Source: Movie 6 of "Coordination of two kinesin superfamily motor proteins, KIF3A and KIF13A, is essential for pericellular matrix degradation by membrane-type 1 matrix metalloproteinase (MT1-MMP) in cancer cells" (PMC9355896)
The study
MT1-MMP is a membrane-bound enzyme that degrades extracellular matrix and is carried in vesicles along microtubules by kinesin motors. The authors silence or tag individual kinesins in HT1080 human fibrosarcoma cells and test what each does in MT1-MMP transport and matrix degradation.

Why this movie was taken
It is part of the live imaging of tagged kinesins together with MT1-MMP. Cells were transfected with MT1-RFP (red, MT1-MMP) and KIF3A-GFP (green, the kinesin KIF3A); overlap appears yellow to orange. No siRNA or drug is mentioned. Cells sit on a gelatin film on a glass-bottomed chamber and are filmed by confocal microscopy, one image every 3 s, at 37°C. Single merged panel, 78 frames, no printed clock. Scale bar 22 µm, visible in the first frame but not in the last.

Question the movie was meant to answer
Are MT1-MMP and KIF3A found on the same vesicles in a living cell, and if so, where are these vesicles and how do they move?

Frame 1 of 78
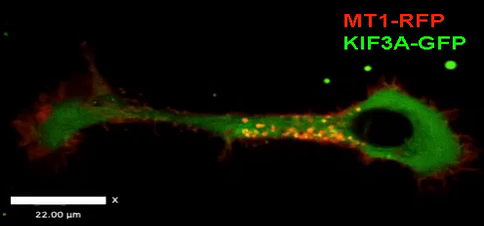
This HT1080 fibrosarcoma cell uses MT1-MMP, a membrane-anchored protease, to cut the matrix it contacts, so its invasiveness depends on delivering the enzyme to the surface. MT1-MMP cycles between plasma membrane and endosomes, and its vesicles ride microtubules. KIF3A is a motor subunit of heterotrimeric kinesin-2, which in other work walks toward microtubule plus ends, usually outward; dynein pulls the other way. The movie asks whether KIF3A shares vesicles with MT1-MMP, and how those vesicles move.

The cell is strongly elongated, roughly 100 µm long, with its nucleus near one end and a thin process running to a spread, ruffled tip. MT1-MMP already occupies the surface, outlining ruffles and fine protrusions at both ends where KIF3A is faint. KIF3A instead fills the cytoplasm and is excluded from the nucleus, suggesting that much of it is soluble, probably idle or overexpressed motor. Many vesicles carry both signals, and they crowd into the stretch of process beside the nucleus, with few farther out. That would fit an endosomal store near the microtubule-organizing centre, though microtubules are unlabelled. Overlap places the motor with its possible cargo but does not show it pulling, and one frame cannot reveal direction of transport or of migration.

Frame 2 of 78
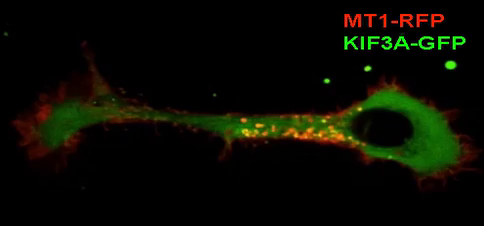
The MT1-MMP store stays essentially in place over this 3 s step. The vesicles carrying both MT1-MMP and KIF3A keep their crowded arrangement in the process beside the nucleus, and those I can match shift by no more than about half a micrometre, too little to call a direction. In other work, kinesin-2 moves at roughly 0.5 to 1 µm/s, so an uninterrupted run would have carried a vesicle 1.5 to 3 µm. Most of these vesicles are therefore probably paused, tethered or held between opposing motors, although runs and reversals shorter than the interval would be missed. Carrying KIF3A evidently does not mean that a vesicle is always travelling.

The ruffled tip also keeps its outline, with MT1-MMP still marking the surface folds and KIF3A still filling the cytoplasm behind them. Neither protrusion nor delivery of vesicles to the tip can be seen yet.

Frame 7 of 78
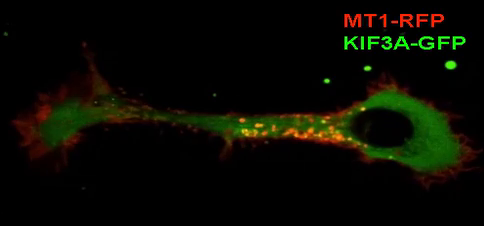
The MT1-MMP store mostly holds its position for another 15 s, which strengthens the view that these vesicles are held in place more than they are travelling. In the process beside the nucleus, the larger vesicles carrying both MT1-MMP and KIF3A only jostle, by well under a micrometre.

One doubly labelled vesicle does creep steadily along the nuclear edge, away from the process, covering about 0.7 µm while the nucleus stays put. A second on the opposite flank drifts the same way, less far. At roughly 0.05 µm/s, the first moves about ten times slower than a typical kinesin-2 run. It is probably hindered, pulled by opposing motors, or carried by slow cytoplasmic flow; its direction alone cannot identify the motor.

The cell edge is livelier: the MT1-MMP-marked fringe around the nuclear end changes shape, probably through actin remodelling. Because MT1-MMP is already in that membrane, this reshaping needs no fresh delivery, and I see no vesicle reaching it.

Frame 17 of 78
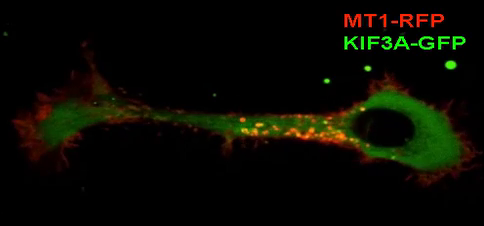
The cell now shifts its nucleus and the inner part of the MT1-MMP/KIF3A store together, by about 0.3 to 0.4 µm away from the tip over these 30 s, while the outer end of the store and the cell's outer edge stay put to within about 0.15 µm. The cytoplasm around the nucleus is probably being repositioned slightly inside a stationary outline. No traceable vesicle makes a sustained run toward the tip.

On top of this shared shift, vesicles beside the nucleus behave differently. The one that crept along the nuclear edge has stalled, jittering with little net progress, while one on the opposite flank drifts about 0.5 µm, not much more than the nucleus itself. Beside it, two neighbouring vesicles approach each other, each by roughly half a micrometre. These differences fit vesicles handled individually, probably by tethers and opposing motors, inside cytoplasm that also moves as a whole.

The MT1-MMP-rich membrane keeps remodelling: thin spikes change around the nuclear end, and the small side protrusion from the process shortens, probably through actin.

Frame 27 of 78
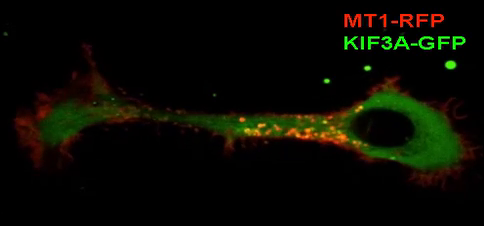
Vesicles carrying both MT1-MMP and KIF3A make short, individually controlled moves over these 30 s, still without a traceable long run toward the tip. The stalled vesicle on the nuclear edge steps back about half a micrometre toward the process, mostly in the last 6 s. A second doubly labelled vesicle, which brightens there as if entering focus, creeps toward it, and they end nearly touching. They remain distinguishable, so this could be docking, a chance meeting on one track, or the prelude to fusion, which I cannot see.

On the opposite flank, a close pair moves up to about 1 µm away from the process while the vesicle ahead slips back and dims. Opposite directions within a few micrometres, plus reversal, support opposing motors or intermittent tethering over bulk flow. KIF3A stays on vesicles through these changes, so its presence alone does not set direction.

At the nuclear end, the MT1-MMP-bearing membrane extends longer, curved spikes, but the cell body stays put.

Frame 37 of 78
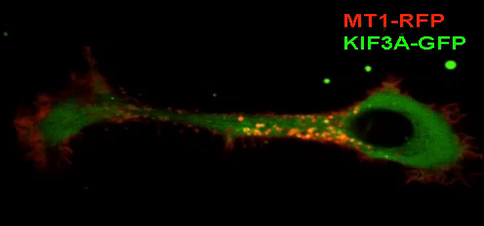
The vesicles carrying both MT1-MMP and KIF3A continue slow, independent moves, while the nucleus ends within about 0.1 µm of where it began and the inner store shifts only about 0.2 µm. On one nuclear flank, the close pair slides back toward the process, the leading member by nearly 1 µm. The leader dims by more than half while its partner keeps its brightness, so it has probably left focus; fusion would be expected to brighten the survivor. On the other flank, neighbours part: the leading vesicle moves about 1 µm farther from the process, while the rear one steps back roughly half a micrometre in the last 6 s.

A KIF3A-rich spot, which also carries some MT1-MMP, moves about 2.5 µm toward the process in 18 s, then lies about 1 µm back within one frame. If it is one structure throughout, vesicles differ in how much KIF3A they hold, and the richest here is also among the most mobile.

At the nuclear end, neighbouring MT1-MMP-bearing spikes curl toward each other and form two adjoining rings, one still not fully closed. Actin probably bends them; the cell body does not advance.

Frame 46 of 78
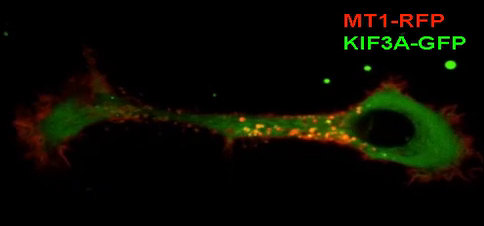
The cell moves its nucleus about 0.45 µm away from the process in 27 s, and the inner MT1-MMP/KIF3A store follows by about 0.4 µm, while the outer cell edge stays put. This is movement of contents inside the cell, not advance of the cell body.

The vesicles beside the nucleus go the same way and somewhat farther. On one flank, the dimmed leader is bright again and the pair, clearly two spots, moves by about 0.5 to 0.8 µm. On the other, the leading vesicle and the one behind it each advance about 1 µm. The excess over the nucleus is only some 0.1 to 0.6 µm, so shared displacement explains much of the creep and slow, hindered motor transport may add the rest. The KIF3A-rich spot instead goes about 1 µm toward the process and returns, again showing reversal. No vesicle makes a long run toward the tip.

At the nuclear end, the two MT1-MMP-bearing rings narrow and fill in to a solid patch. This would suit ruffles closing for uptake or simply folding flat, and no internalized vesicle is visible. Farther round, another hook forms. In the thin neck near the tip, KIF3A signal has fallen by about half since the opening seconds while the bulk cytoplasm hardly changes, so cytoplasm probably leaves the neck or the focal plane.

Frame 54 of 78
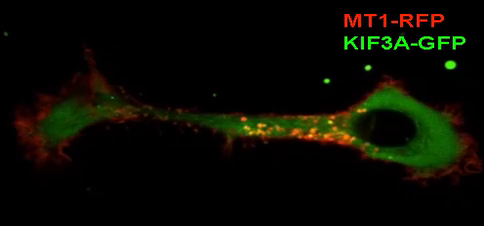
The cell keeps moving its nucleus away from the process, by another 0.35 µm in 24 s, and the store shifts about 0.2 to 0.3 µm with it although the outer cell edge does not advance. Vesicles beside the nucleus share this drift. On one flank, the pair rearranges from nearly stacked to in line along the nuclear edge; its leader gains about 1 µm, nearly all within 6 s, a brief burst of roughly 0.17 µm/s that the nucleus does not share. On the other, a doubly labelled vesicle advances about 0.6 µm, only slightly more than the nucleus, and the KIF3A-rich spot goes about 1 µm the same way with one brief step back. The burst and the reversal favour intermittent motor pulling; the slow part is mostly shared displacement.

At the nuclear end, the hooked MT1-MMP-bearing protrusion curls into a nearly closed ring, as the neighbouring spikes did earlier, while spikes beneath the cell body shorten. Actin probably drives this folding. In other cells, curving ruffles close into macropinosomes, but some collapse without sealing (PMC8355319); no internalized vesicle is visible here.

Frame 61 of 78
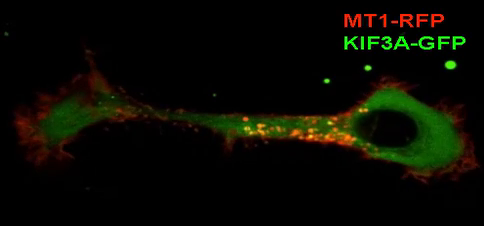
The vesicles beside the nucleus move little except with the nucleus, which slides a further 0.4 µm away from the process in 21 s. On one flank, the pair keeps its in-line order and gains about 0.3 to 0.4 µm, almost all in the last few seconds. On the other, one doubly labelled vesicle creeps about 0.5 µm and the other hardly moves. These gains match or fall short of the nuclear shift, so motor-driven movement along the nuclear edge has nearly stopped, as expected if vesicles are often tethered or held by balanced motors. The inner store moves only slightly, about 0.1 µm. The KIF3A-rich spot fades within about 10 s; it may have left focus or dispersed. Near the tip, a small spot carrying both labels drifts about 1 µm, mostly sideways.

The MT1-MMP-bearing ring at the nuclear end stays closed and narrows until its dark centre has nearly filled. That is what a closing uptake cup would look like, but a ring collapsing flat would look the same, and no internalized vesicle is visible. On the shoulder above the nucleus, spikes lengthen sideways, probably through actin assembly, without visible vesicle delivery.

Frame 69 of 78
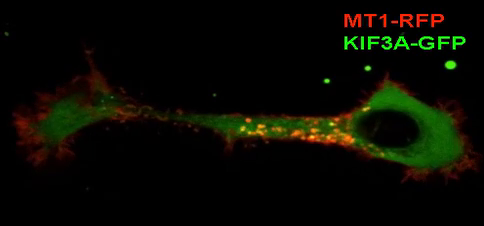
The vesicles carrying both MT1-MMP and KIF3A resume short, independent moves, again fitting intermittent motor pulling, while the nucleus and inner store drift another 0.3 to 0.4 µm away from the tip together. On one nuclear flank, the pair tilts early, pauses, then in the last 9 s the rear member gains roughly 0.7 µm and closes on its leader; both spots remain distinguishable, so this is not fusion. On the opposite flank, a doubly labelled vesicle brightens, probably entering focus, and creeps about 0.9 µm away from the process, mostly in its first 9 s and well beyond the nuclear shift.

At the store's outer end, one vesicle shifts about 1 µm toward the tip while its neighbour slips about 0.6 µm toward the nucleus. These opposite moves cannot come from shared drift, but the outward step is too short to count as delivery.

The ring at the nuclear end loses its opening and becomes a solid, spiky patch. Above the nucleus, the sideways spikes shorten and one upright spike emerges as the shoulder sharpens, probably through local actin turnover. In the neck near the tip, where KIF3A is now less than half its level in the opening seconds, MT1-MMP outlines curved threads, which could be tubular carriers or surface folds slackened as the neck empties.

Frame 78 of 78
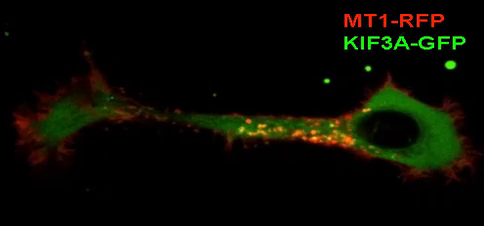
The MT1-MMP/KIF3A store ends the movie still crowded in the process beside the nucleus, drifting only about 0.1 to 0.3 µm in these 27 s while the nucleus almost stops. Since the start, though, the inner store and the nucleus have moved nearly 2 µm away from the tip together. On one nuclear flank, the closely spaced pair levels out along the nuclear edge with little net advance, two spots still distinguishable, so its earlier catch-up was a brief burst. On the other, the vesicle that had brightened dims within about 6 s, probably leaving focus, while its neighbours jitter.

Toward the tip, the MT1-MMP-marked threads stay curved and change only slightly, one arch flattening a little. Such persistence fits surface folds or slow tubules better than carriers under steady pull. Just behind the tip, a small spot carrying both labels creeps about 1.5 µm, mostly back toward the cell body. Spikes beside the nuclear shoulder become longer and more distinct, probably through actin assembly, without cell-body advance.

Overall, KIF3A and MT1-MMP do share vesicles, mostly near the nucleus, moving in short, reversible steps within cytoplasm that itself drifts. Without KIF3A loss or faster imaging, the movie cannot show which motor drives them.

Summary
HT1080 cells degrade matrix with MT1-MMP, which reaches the surface by vesicle transport along microtubules and returns by endocytosis. Here MT1-MMP already lines the ruffles and spikes at both ends of the cell, while KIF3A fills the cytoplasm and also marks most MT1-MMP vesicles, crowded in the process beside the nucleus. Over about 231 s this store keeps its arrangement, but its inner part and the nucleus drift together nearly 2 µm away from the tip, mostly between 108 and 204 s, while the cell's outer edge stays put. Vesicles along the nuclear edge creep at roughly 0.05 µm/s (0–18 s), stall, then step in opposite directions (48–108 s). From 108 to 180 s they move away from the process largely with the nucleus, with one brief burst, and then resume short independent moves (by 204 s). Reversals and neighbours moving oppositely fit opposing motors and intermittent tethering. MT1-MMP-bearing spikes remodel throughout, probably through actin; twice at the nuclear end they curl into rings that narrow and fill in (about 81–135 s and 135–190 s), with no internalized vesicle visible. I could trace no vesicle from the store to the tip.

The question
Partly answered. KIF3A and MT1-MMP signals coincide on many vesicles, mainly between the nucleus and the mid-process, from frame 1 to frame 78: about nine in ten MT1-MMP spots in the store have their own KIF3A peak. MT1-MMP-rich membrane with little KIF3A argues against simple signal bleed-through, and moving spots that keep both signals (frames 17–37 and 54–78) argue against chance overlap. Tagged, probably overexpressed KIF3A may exaggerate the sharing; in macrophages, endogenous KIF3A overlapped only about 2% with MT1-MMP (PMC10494930). Apart from the shared drift, movement is short, slow and reversible; no long outward run was traceable. Active kinesin-2 moves at 0.7–0.9 µm/s in runs under 1 µm in vitro (PMC12527917), so at 3 s per frame runs could be missed. The movie does not show that KIF3A drives the motion.

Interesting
1. Both edges of the nucleus shift about 1.7 µm away from the process at nearly constant size, and the inner store goes with it, while the outer cell edge barely moves. The nucleus is probably being repositioned inside the cell. Sure of the shift, unsure of the cause. Test with a nuclear label, z-stacks, and dynein or myosin inhibition.

2. Vesicles differ in KIF3A relative to MT1-MMP: some look MT1-MMP-rich (frame 78), and one KIF3A-rich spot, which also carried MT1-MMP, reversed repeatedly. This could mean motor exchange or distinct compartments. Fairly sure the ratios differ, though focus and expression contribute. Test with endogenous tagging, Rab5/Rab7/Rab11 markers and ratio tracking.

3. KIF3A in the thin neck near the tip falls by more than half while bulk cytoplasm changes by only about a tenth, and MT1-MMP there comes to outline curved threads that persist (frames 65–78). The neck may be emptying and its membrane slackening, or leaving focus; low confidence. Test with a plasma-membrane label, z-stacks, a volume dye and nocodazole.

